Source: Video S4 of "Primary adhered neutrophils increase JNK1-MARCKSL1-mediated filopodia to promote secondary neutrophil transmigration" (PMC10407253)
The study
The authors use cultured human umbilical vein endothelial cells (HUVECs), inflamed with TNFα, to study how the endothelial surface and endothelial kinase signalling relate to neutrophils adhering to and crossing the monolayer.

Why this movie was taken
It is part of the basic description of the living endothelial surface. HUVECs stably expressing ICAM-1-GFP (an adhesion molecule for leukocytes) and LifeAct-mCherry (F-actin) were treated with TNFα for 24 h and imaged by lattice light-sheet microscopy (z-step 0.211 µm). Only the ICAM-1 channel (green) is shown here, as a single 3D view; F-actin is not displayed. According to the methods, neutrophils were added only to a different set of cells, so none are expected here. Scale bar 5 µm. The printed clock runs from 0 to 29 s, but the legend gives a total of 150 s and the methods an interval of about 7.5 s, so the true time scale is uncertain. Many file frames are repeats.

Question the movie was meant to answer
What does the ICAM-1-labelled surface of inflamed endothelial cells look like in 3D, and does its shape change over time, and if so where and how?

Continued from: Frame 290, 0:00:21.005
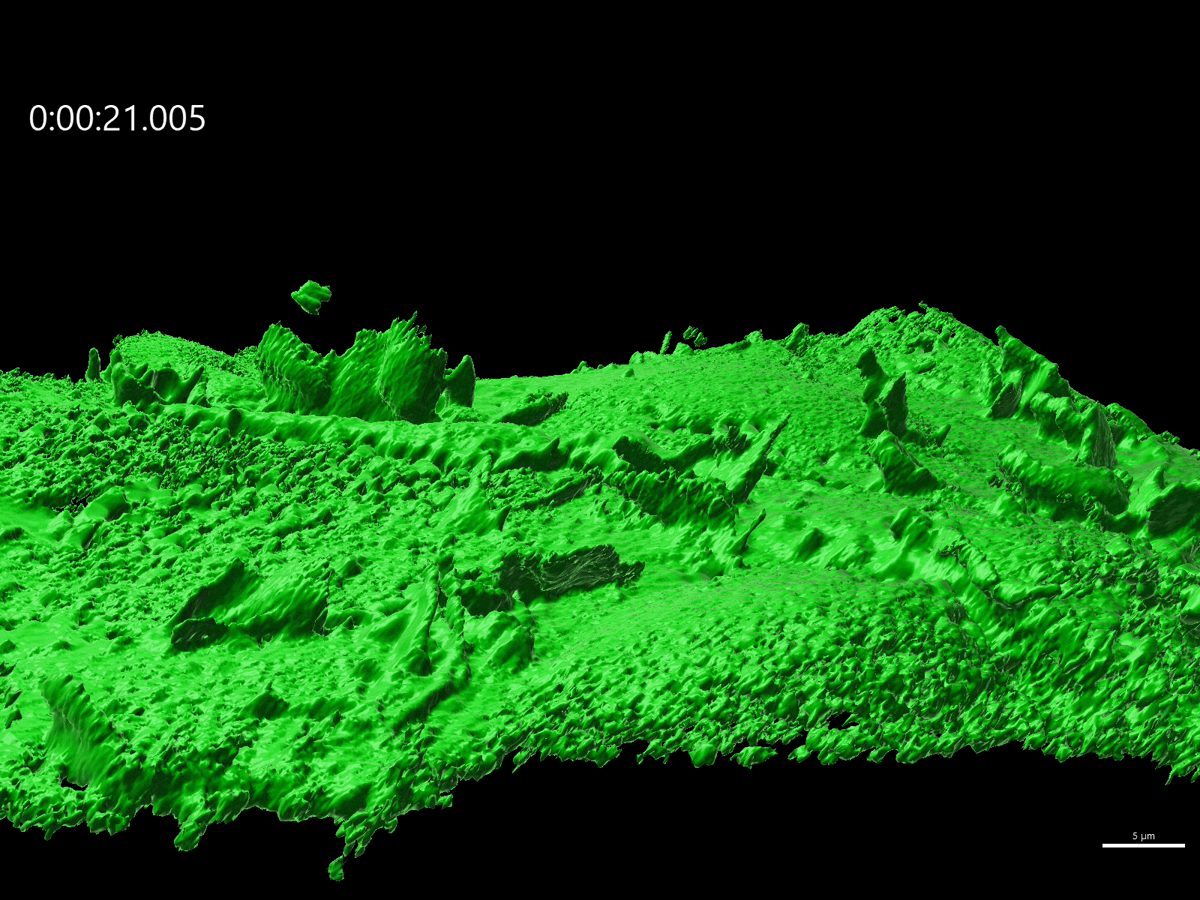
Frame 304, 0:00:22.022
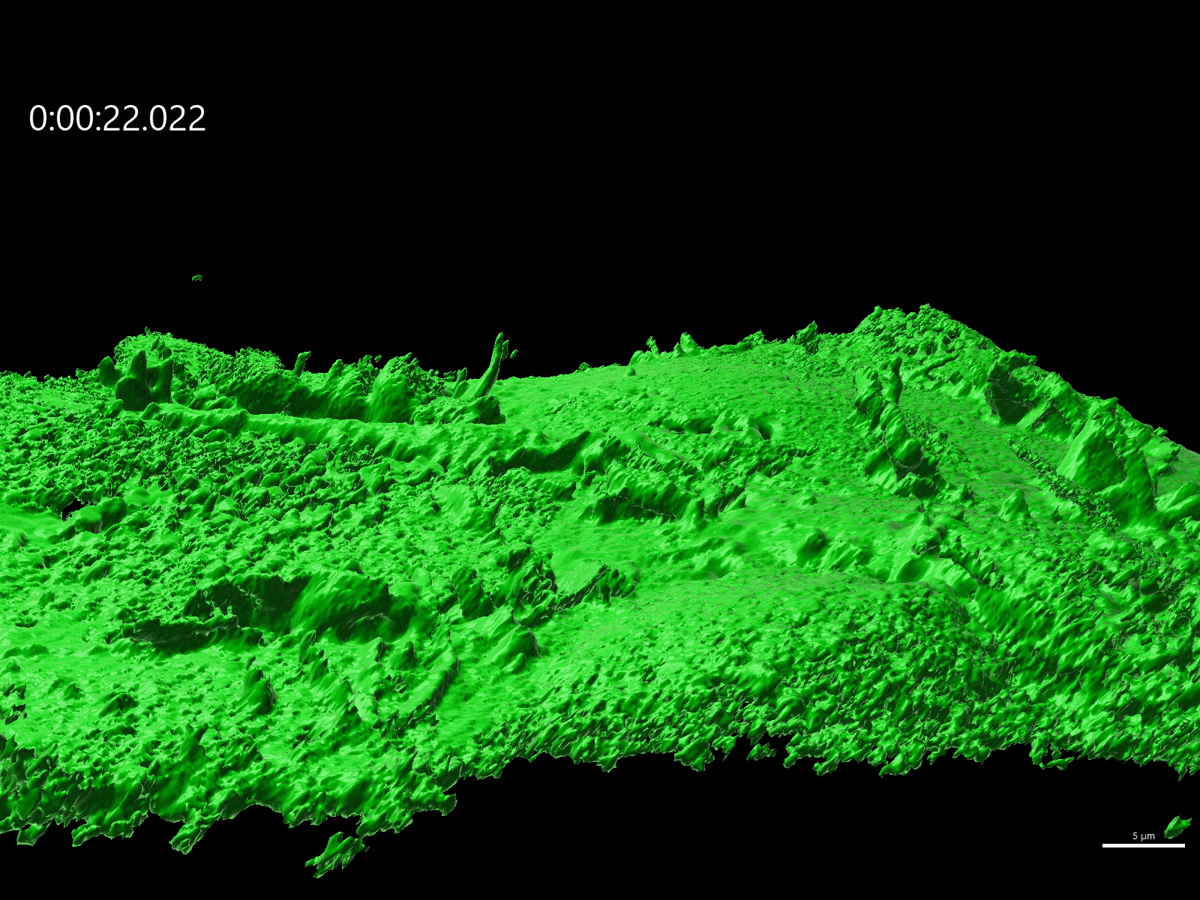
Many of the tall folds subside together in this single abrupt step, while others grow, so the lull is broad but not complete. Toward the rear, the notched wall sinks to a row of low, rounded mounds with a slender finger at one end, and the isolated piece above it vanishes. That timing suits a poorly rendered tip of the wall, although a fragment could have drifted away. The bulge-edge sheet shrinks to a ragged fold, the sheet near the foreground edge disappears, and the mid-surface ridges and slanted finger flatten. Faster actin disassembly than assembly at these sites probably explains this, but the overlap may be chance.

By contrast, the creased foreground sheet lengthens into a curved, hollow-faced fold more than 10 µm long, without closing into a cup, and tall pointed folds still stand on the far flank. The rear's long, low ridge again outlasts the folds beside it, which favours a cell border or stable fold over a ruffle. The broad cell contours hold.

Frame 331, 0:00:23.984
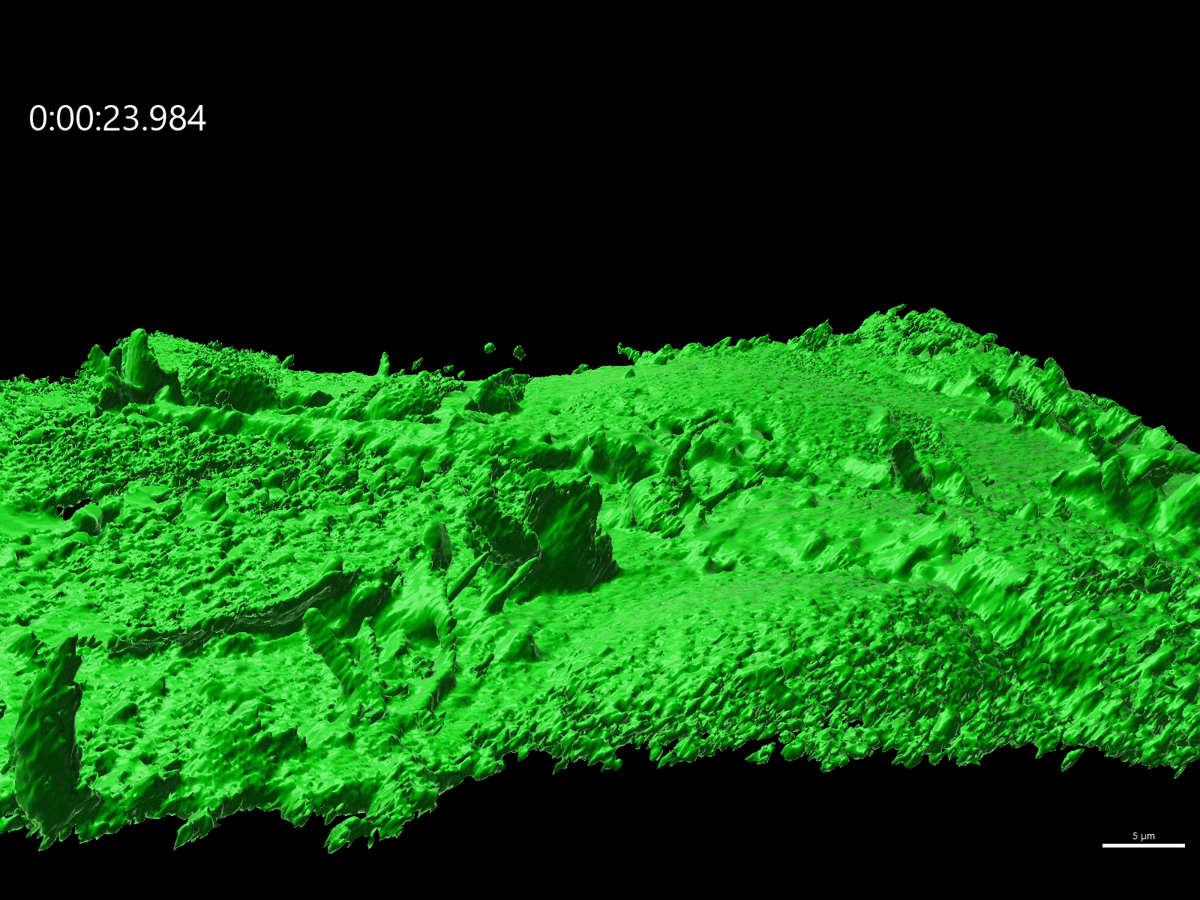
The cells end the lull in one abrupt step by raising new tall sheets, so the shared collapse was not a lasting shutdown of surface activity. At the bulge edge, the ragged fold becomes a broad, angled sheet several micrometres tall, with straight fingers slanting from its base. A tall, narrow sheet also rises near the foreground edge, about where one had just disappeared. Such quick return suggests that these patches keep their actin-assembly machinery, probably Rac1 and Arp2/3, after a sheet is lost. The angled sheet is open, so it shows no uptake. The older foreground site, about 10 µm nearer the front, carries only short folds and fingers.

The long, hollow-faced fold meanwhile drops to a thin, low ridge, and the far-flank sheets subside. Toward the rear, a rounded flap rises as the slender finger vanishes, leaving two isolated ICAM-1-positive pieces near its former tip. This favours a thinning, poorly rendered protrusion, though shedding remains possible. The rear's long ridge and broad cell contours persist.

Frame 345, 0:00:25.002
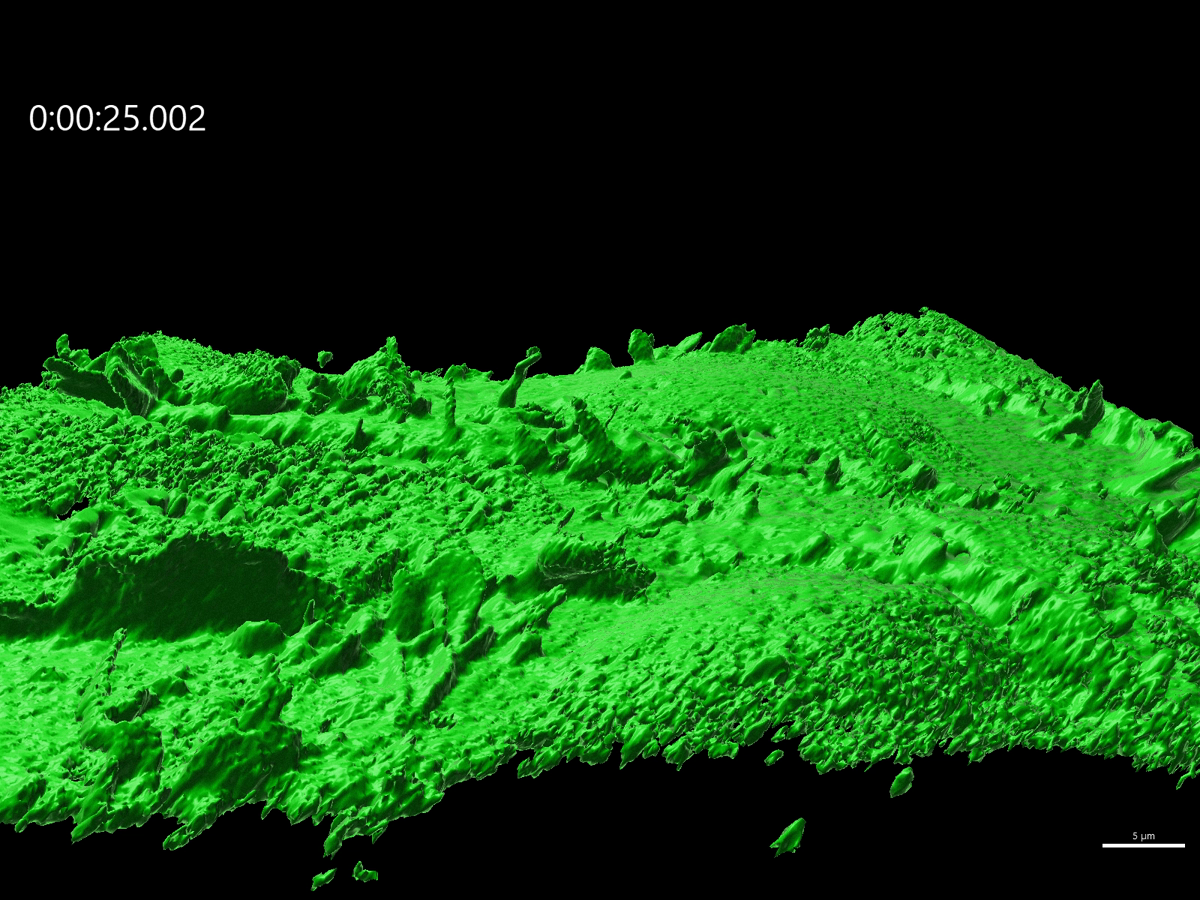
The cells raise the thin foreground ridge left by the hollow-faced fold into a wall at least 20 µm long and several micrometres tall, its outer end running out of view. This happens in the first of two abrupt steps, so the fold's drop was a pause rather than its end. It supports low ridges as bases from which ruffles can regrow, probably through renewed branched actin along their length. In the next volume the wall persists with a rounder crest but loses its inner end, so one ruffle can grow and withdraw along different stretches.

Meanwhile, the tall sheet near the foreground edge gives way to low, curved ridges, then to patchy folds. The bulge-edge sheet first narrows, then drops to a ragged fold, while a leaf-like sheet stands up at the older foreground site in front of it. Toward the rear, the rounded flap sharpens, then opens into a low, ragged hollow, and a bent finger and small flaps rise along the crest. Isolated ICAM-1-positive pieces beyond the front edge may belong to cropped protrusions or be fragments. Broad cell contours hold.

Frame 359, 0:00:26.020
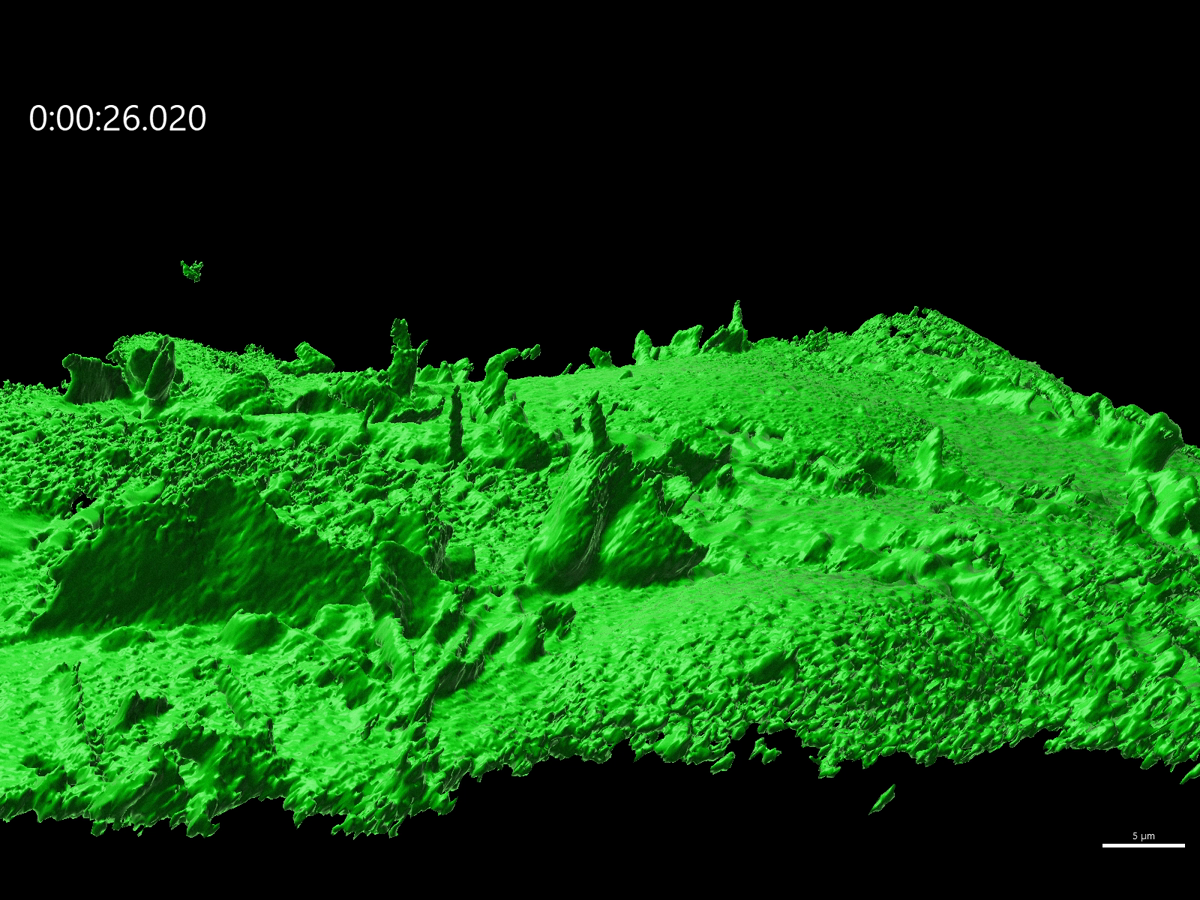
The cells raise tall sheets from low folds again in one abrupt step, supporting the idea that a collapsed ruffle leaves a base from which another can grow. At the bulge edge, the ragged fold becomes two broad sheets meeting at an angle, roughly 10 µm tall with a finger at the top, while the leaf-like sheet at the older foreground site crumples. Renewed branched actin with bundled ribs probably lifts them, though existing membrane may also unfold; the pair is open, so uptake is not shown.

The long foreground wall grows taller and more pointed, regaining length at its inner end as its outer end withdraws, so its active stretch seems to shift along the base. Toward the rear, the ragged hollow gives way to two upright sheets, and fingers lengthen nearby. A new ICAM-1-positive piece lies well above the rear surface, making a fragment more plausible than an unrendered stalk, though neither is proven. Broad cell contours hold.

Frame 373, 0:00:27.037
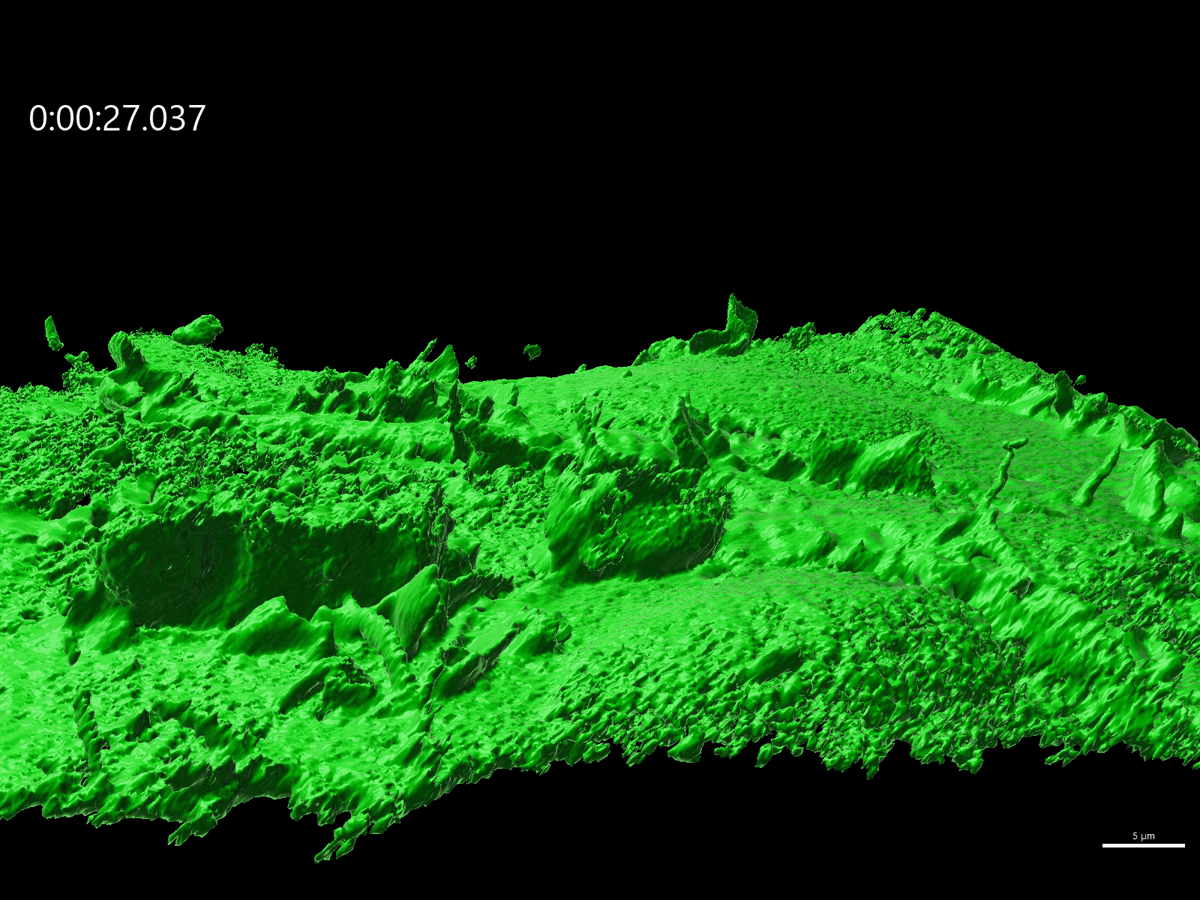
The cells bend two tall ruffles into hollow, cup-like folds in one abrupt step, so flat sheets and cups again look like stages of the same structures. At the bulge edge, the paired sheets lose their height and top finger and become a broad, lumpy-floored hollow about 10 µm across. The long foreground wall drops to an even crest, its outer end withdraws further and curves inward, and low pointed flaps rise along its front, including at the older foreground site. Actin may be failing at the crest while branching continues at the base, though the wall could simply be curling. Both hollows stay open, so macropinocytic uptake is still not shown.

Toward the rear, the two upright sheets crumple into a curled flap, while fingers along the crest give way to one leaf-like sheet. Mid-surface, low folds join into a long ruffle, and two thin fingers appear on smooth membrane toward the far flank. The high isolated piece is gone, consistent with a drifting fragment. Broad cell contours hold.

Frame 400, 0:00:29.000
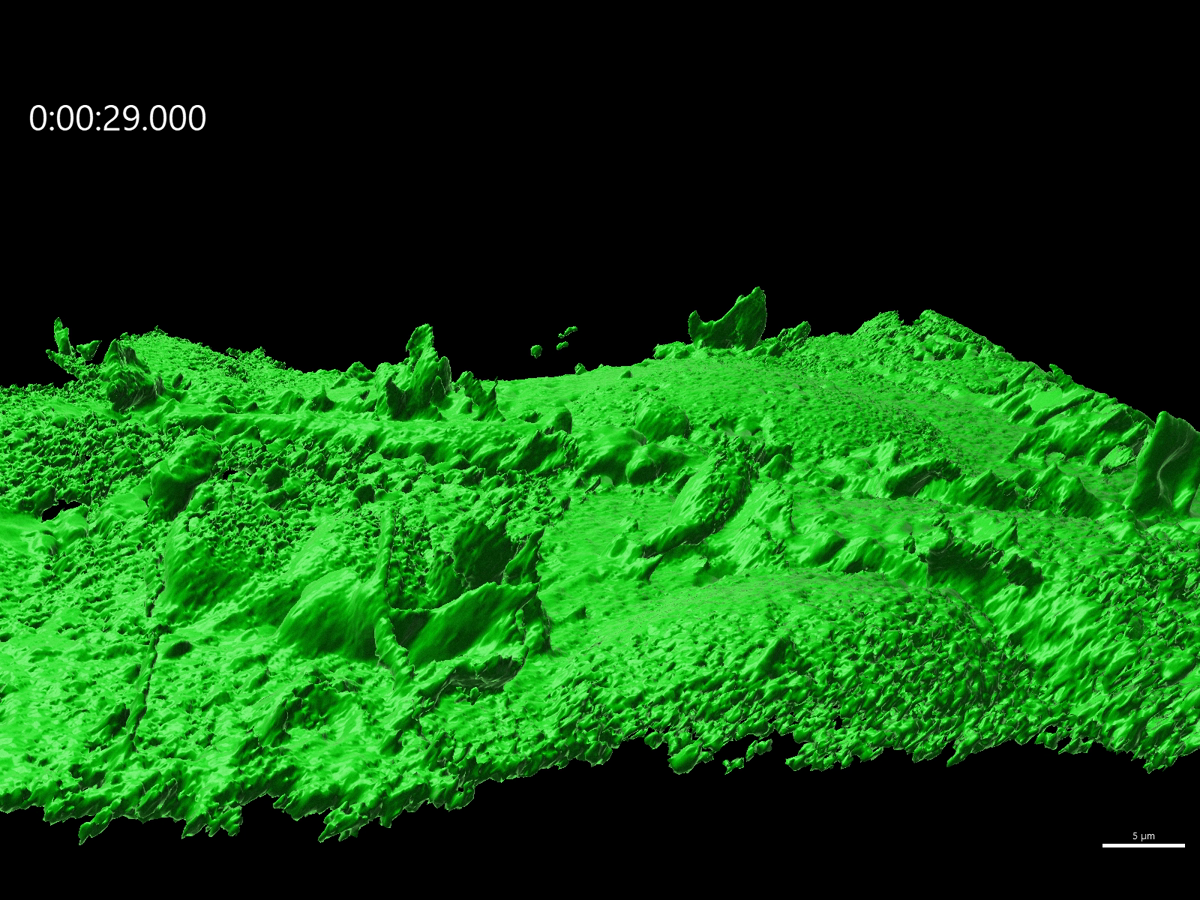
The cells flatten the 20 µm foreground wall in the first of two abrupt steps, while the low flaps along its front grow into two broad sheets with a stout finger between them, back at the older foreground site. One ruffle thus gives way to the next beside it. Only a low, bumpy swell marks the wall's place, so actin loss and retraction, or membrane settling flat, are both possible. One step later the sheets persist around a new open hollow, and a thin, straight ridge lies nearby, perhaps a fallen finger.

The bulge-edge hollow narrows to a curled fold that lasts through both steps; no sealed vesicle appears, so uptake remains unproven. A tall far-flank sheet grows as the two thin fingers disappear, and a blade rises toward the rear beside the persistent long ridge.

The broad cell contours hold to the end. Without neutrophils, these inflamed cells keep remodelling their ICAM-1-bearing surface locally, probably through actin turnover, which could vary where ICAM-1 meets passing leukocytes.

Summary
Inflamed endothelial cells carry ICAM-1, the ligand for neutrophil β2 integrins, on an apical surface that they reshape locally without visible cell movement. At 0 s, slender fingers and upright sheets stand on a bump-covered membrane. The foreground site raises a cup (8.0 s), a sheet perhaps 10 µm tall (around 8–9 s), fanned fingers (13.0 s) and low crumpled folds (17.0 s), then rises again more than once. From about 20 s a second site, about 10 µm behind it along the edge of a smooth bulge, raises and loses large sheets. Many tall folds subside together at 22.0 s, but one long foreground fold grows and the far flank stays active; sheets return by about 23 s. A wall at least 20 µm long stands from about 24 s, then flattens by 28 s as new sheets rise in front of it.

Rapid assembly and disassembly of branched and bundled actin probably drives much of this, with some passive bending. F-actin is not shown here, but a companion LifeAct view of the same field finds it in the bulge-edge sheets, the long wall and the later rear sheets, and not clearly in the early foreground or far-flank sheets. All times are printed clock, with one new volume per clock second; real elapsed time is about five times longer by the legend, or 7.5 times by the methods.

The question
The movie answers clearly what the surface looks like and that it changes. The ICAM-1-bearing membrane forms low bumps, fingers, sheets, ridges and open cups up to roughly 10 µm tall, on gently swelling cell bodies (0 s). Change is concentrated in tall protrusions, which grow, curl, topple or withdraw in the foreground, mid-surface, rear and far flank; compare 0, 8.0, 16.0, 22.0 and 29.0 s. Cell contours and a long rear ridge, visible from about 7–9 s, are steadier. It answers "how" only partly: volumes are too far apart to follow single protrusions, the time scale is uncertain, and neither mechanism nor TNFα dependence can be judged from one treated field. ICAM-1-GFP itself may add protrusions, since expressing it gave Cos7 cells filopodia (PMC2893160).

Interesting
First, ruffling returns to the same foreground site after repeated collapse, although new sites also appear. Local Rac1 or Arp2/3 activity may persist there. I am fairly sure of the recurrence, unsure of the cause. Test with a Rac1 biosensor, faster volumes and Arp2/3 inhibition.

Second, tall ICAM-1 sheets seem to differ in F-actin: some carry clear LifeAct signal and others little. They may belong to cells with different LifeAct levels, hold thin actin below threshold, or include actin-poor blebs. In other work, blocking actin polymerization sharply reduced ICAM-1-positive dorsal filopodia (PMC2893160), so truly actin-free sheets would be surprising. Confidence is moderate for the difference, low for the cause. Test with phalloidin, a neutral membrane dye and a junction marker.

Third, sheets, fingers and open cups replace one another at shared bases, and no cup visibly seals. They could be phases of one ruffle cycle, or some could be early macropinocytic cups. Confidence is moderate for interchange, low for uptake. Test with fluorescent dextran and sectioned volumes, with and without a macropinocytosis inhibitor.

Fourth, bump-rich and smoother membrane lie side by side and largely keep their places while tall folds turn over. Neighbouring cells or domains may differ in microvillus density, and so in where ICAM-1 is exposed. Confidence is low, because thresholding and expression affect texture. Test with a junction marker, ezrin staining and scanning electron microscopy.

